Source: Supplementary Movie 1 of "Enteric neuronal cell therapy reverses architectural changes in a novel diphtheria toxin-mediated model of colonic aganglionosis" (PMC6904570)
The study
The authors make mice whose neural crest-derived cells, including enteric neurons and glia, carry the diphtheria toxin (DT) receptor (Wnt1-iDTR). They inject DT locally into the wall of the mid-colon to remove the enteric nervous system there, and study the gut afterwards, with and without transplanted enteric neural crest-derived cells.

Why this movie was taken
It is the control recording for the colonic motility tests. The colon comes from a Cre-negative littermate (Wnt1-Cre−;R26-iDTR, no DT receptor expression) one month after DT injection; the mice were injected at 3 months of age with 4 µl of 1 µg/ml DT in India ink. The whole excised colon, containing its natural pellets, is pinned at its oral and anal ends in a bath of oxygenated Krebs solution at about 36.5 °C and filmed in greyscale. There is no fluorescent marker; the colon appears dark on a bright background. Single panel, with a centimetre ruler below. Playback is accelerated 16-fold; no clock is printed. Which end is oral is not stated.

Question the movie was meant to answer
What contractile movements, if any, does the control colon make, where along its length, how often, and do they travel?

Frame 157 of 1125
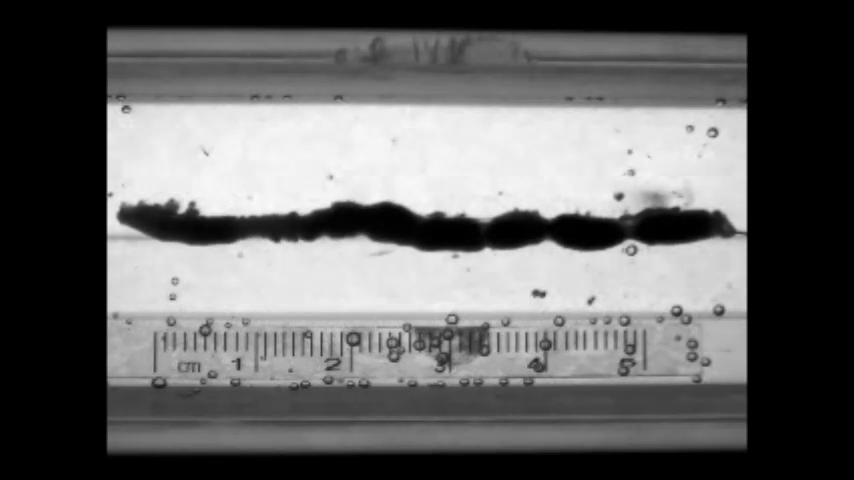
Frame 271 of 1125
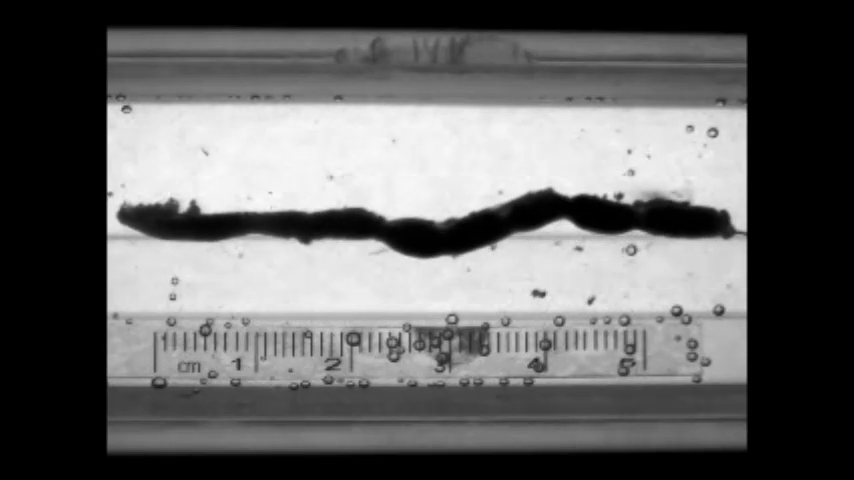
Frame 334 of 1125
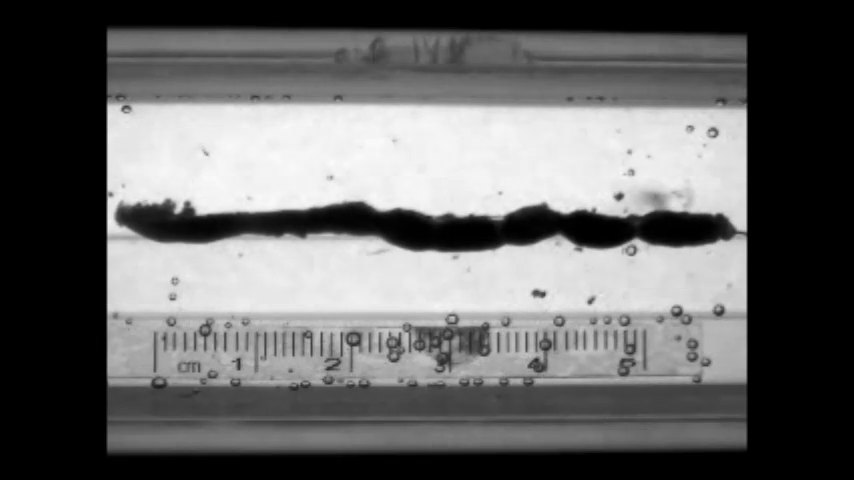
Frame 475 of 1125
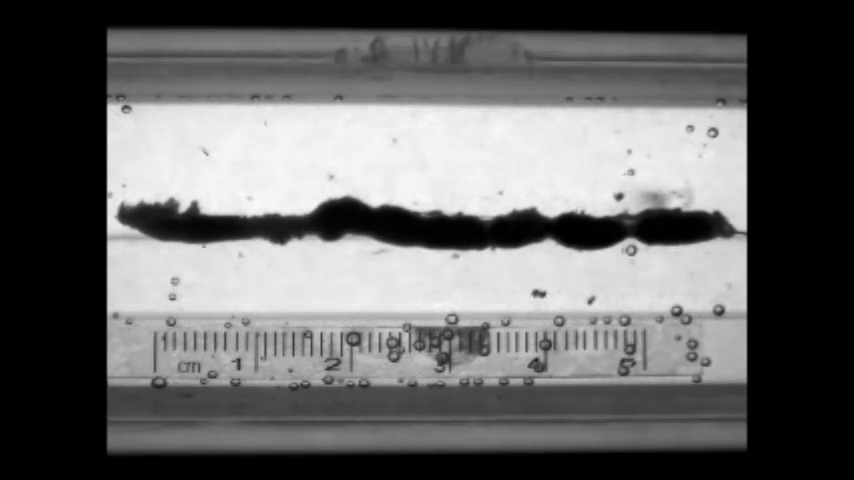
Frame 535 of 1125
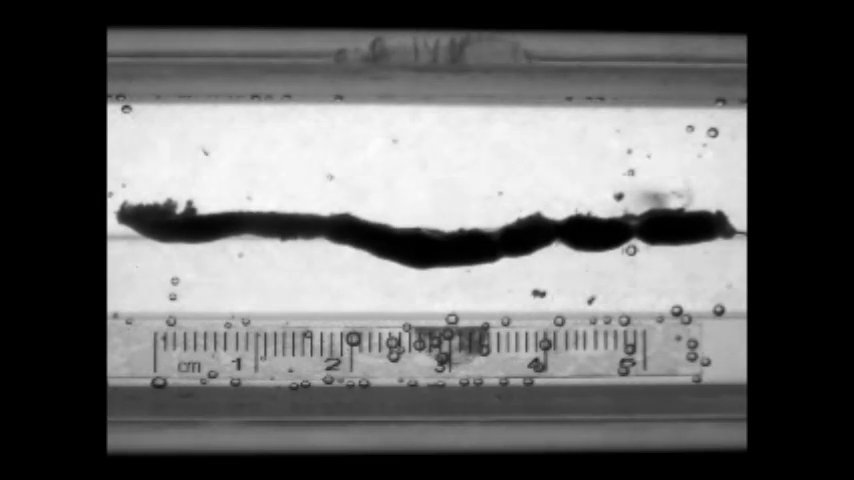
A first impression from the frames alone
A twitch of the distant pellets is locked to every ring onset, before the ring can have reached them. At all four ring onsets (near frames 129, 417, 705 and 977) the distant pellets jerk about 1 mm toward the 5 cm end and return. In the sampled frames 129, 417 and 706 the pellet column also looks straighter and sits slightly higher than in the frame before, as if the tube had been pulled taut. The ring itself needs about 100 frames to cover just over 1 cm, so the twitch cannot be the ring arriving. A fast neural command to longitudinal muscle along the whole colon is possible, with the slow ring as the local circular part of the same programme. A passive tug from the pinch is the main alternative. A ring starting at 0.6–1 cm might be expected to pull the pellets toward itself, yet they move away, so a simple tug does not easily explain the direction; a pressure pulse could.

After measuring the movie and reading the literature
Recurrent jerks of colon pellets toward anal end
In this control colon the pellets jerk toward the anal end at all four starts of a contraction ring, but 14 of 18 large jerks happen at other times, so the jerk is a recurrent event that may be loosely timed with ring starts, and what drives it is untested.

What drives the jerk could not be tested: there is no nerve block, clamp or muscle signal, and in a tube pinned at both ends any anal-ward movement of the middle must stretch the oral end and shorten the anal end.

The jerk itself is real. At all four ring onsets the pellet column moves 4-7 px toward 5 cm in one two-frame step (frames 129, 415, 703, 977), while the ruler does not move. Over the whole rise it is 0.5-1.1 mm. The distal tube lifts slightly, and straightens in three of four.

It does not belong to ring onsets. Fourteen of the 18 jerks above 4 px are elsewhere and are as large. Jerks are no more frequent while rings travel. The Wnt1-iDTR movie has 50, many between rings.

The column from about 1.9 to 4.4 cm moves as a block. The anal stretch shortens in 18 of 18 jerks, also when measured along its curve, so it is not only sideways bending; shortening peaks near 4.6 cm. Wall at the oral end is dragged anal-ward in 17 of 18, and in 46 of 50 in movie 2, which an outward push from the pinch does not predict. I favour recurrent longitudinal shortening near the anal end, at about even odds. Against it, only half the movement is reversed within 20 frames, and in movie 2 the last wall window is still in only 20 of 50 jerks.

A loose timing with onset survives. All four onsets have a jerk within four frames (p=0.004 by circular shift), after the pinch in three and before it in one by a measure that resists translation. The test is post hoc, has four events in one colon, and fails at 5 px (p=0.45). Movie 2, with six rings, gives p from 0.016 to 0.72. A different feature marks onset jerks better: oral-ward creep beforehand, in four of four against three of 14 others. That raises recoil as a serious rival.

In what I read and viewed, the paper plots only ring frequency, length and speed; Figs 2 and 3 and the supplement page viewed show no such movement. Longitudinal constrictions before and between peristaltic contractions are described already, as are mainly longitudinal fast contractions in rabbit colon and synchronous distal junction potentials in mouse. This is a new case of a known kind. Full-frame-rate wall-strain mapping in several colons, with tetrodotoxin and a mid-colon clamp, would decide.

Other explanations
1. Recoil: the pellets creep oral-ward (oral shortening/widening) before a ring and then spring back. About 25% as the main cause of the onset jerks. For: creep in 4 of 4 onset jerks and 3 of 14 others; partial return. A relaxing oral segment would also move oral wall anal-ward. Against: 11 of 14 other jerks of the same size have no such creep.
2. Colon-wide neural command to longitudinal muscle at ring onset (first reader's idea): about 12%. For: 4 of 4 onsets within 4 frames, p=0.004; at 703 the jerk precedes the pinch measure (707). Against: 14 of 18 equal jerks without onset; 2-4 cm moves as a block with little shortening; locking fails at 5 px. Nerve block untested.
3. Passive push or pressure pulse from the pinch: about 8%. For: jerk 4 frames after pinch onset in 3 of 4. Against: jerks without a new ring; wall oral to the ring dragged anal-ward.
4. Stretch from the jerk triggers the ring: about 5%; 14 of 18 jerks trigger none. Untested.
5. Camera shake: excluded (ruler). Bath flow: unlikely, not tested.

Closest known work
Nearest: PMC5900429 (opened, keyword passages): L-type strain mapping of gut; a figure legend adapted from Lentle 2008 describes short-lived longitudinal constrictions in advance of peristaltic constriction, and more extensive, rapidly propagating ones (likely fast phasic) when there is no peristalsis. Same: longitudinal events with and between rings. Differs: wall strain measured directly, no pellet tug.
PMC5401895 (opened, passages): rabbit colon 'fast phasic' contractions, chiefly longitudinal, about 30 mm/s; single irregular ones persist in tetrodotoxin. Differs: rabbit, fluid-filled, drugs.
PMC8355373 (opened, passages): mouse colon; junction potentials synchronous in proximal and distal colon at proximal contraction onset; myogenic bursts every 31.5 s in tetrodotoxin. Differs: electrical recording.
PMC9837477 (opened, passages): guinea-pig transient neural events at 0.2-0.8 Hz, faster than these jerks.
PMC3618275 and PMC7040375 (opened, passages): diameter maps of rat and mouse colon; no such jerk in the passages read.
Left as new: only a description in pellet-filled mouse colon, plus an unreplicated hint (4 of 4 onsets, one control colon) of timing and preceding oral-ward creep.

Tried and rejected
First phase-correlation script failed. A 6-px search clipped jerks, redone at 14 px. First movie 2 tracking used wrong rows and threshold, replaced by a check. Fixed-window onset can be biased by the jerk's own translation, so a neck-to-bulge measure was added. No stable period in movie 1; weak at 18-20 frames in movie 2, maximum autocorrelation 0.18. Jerk rate is not concentrated in ring travel: 8 of 23 in 340 frames against 15 in 784 (movie 1), 21 of 65 in 342 against 44 in 782 (movie 2). My earlier statements that movie 2 jerks return to baseline and that its anal wall stays still were withdrawn after a check. Pellet joints widen at 4 of 4 onset jerks, but passive shortening would do the same.

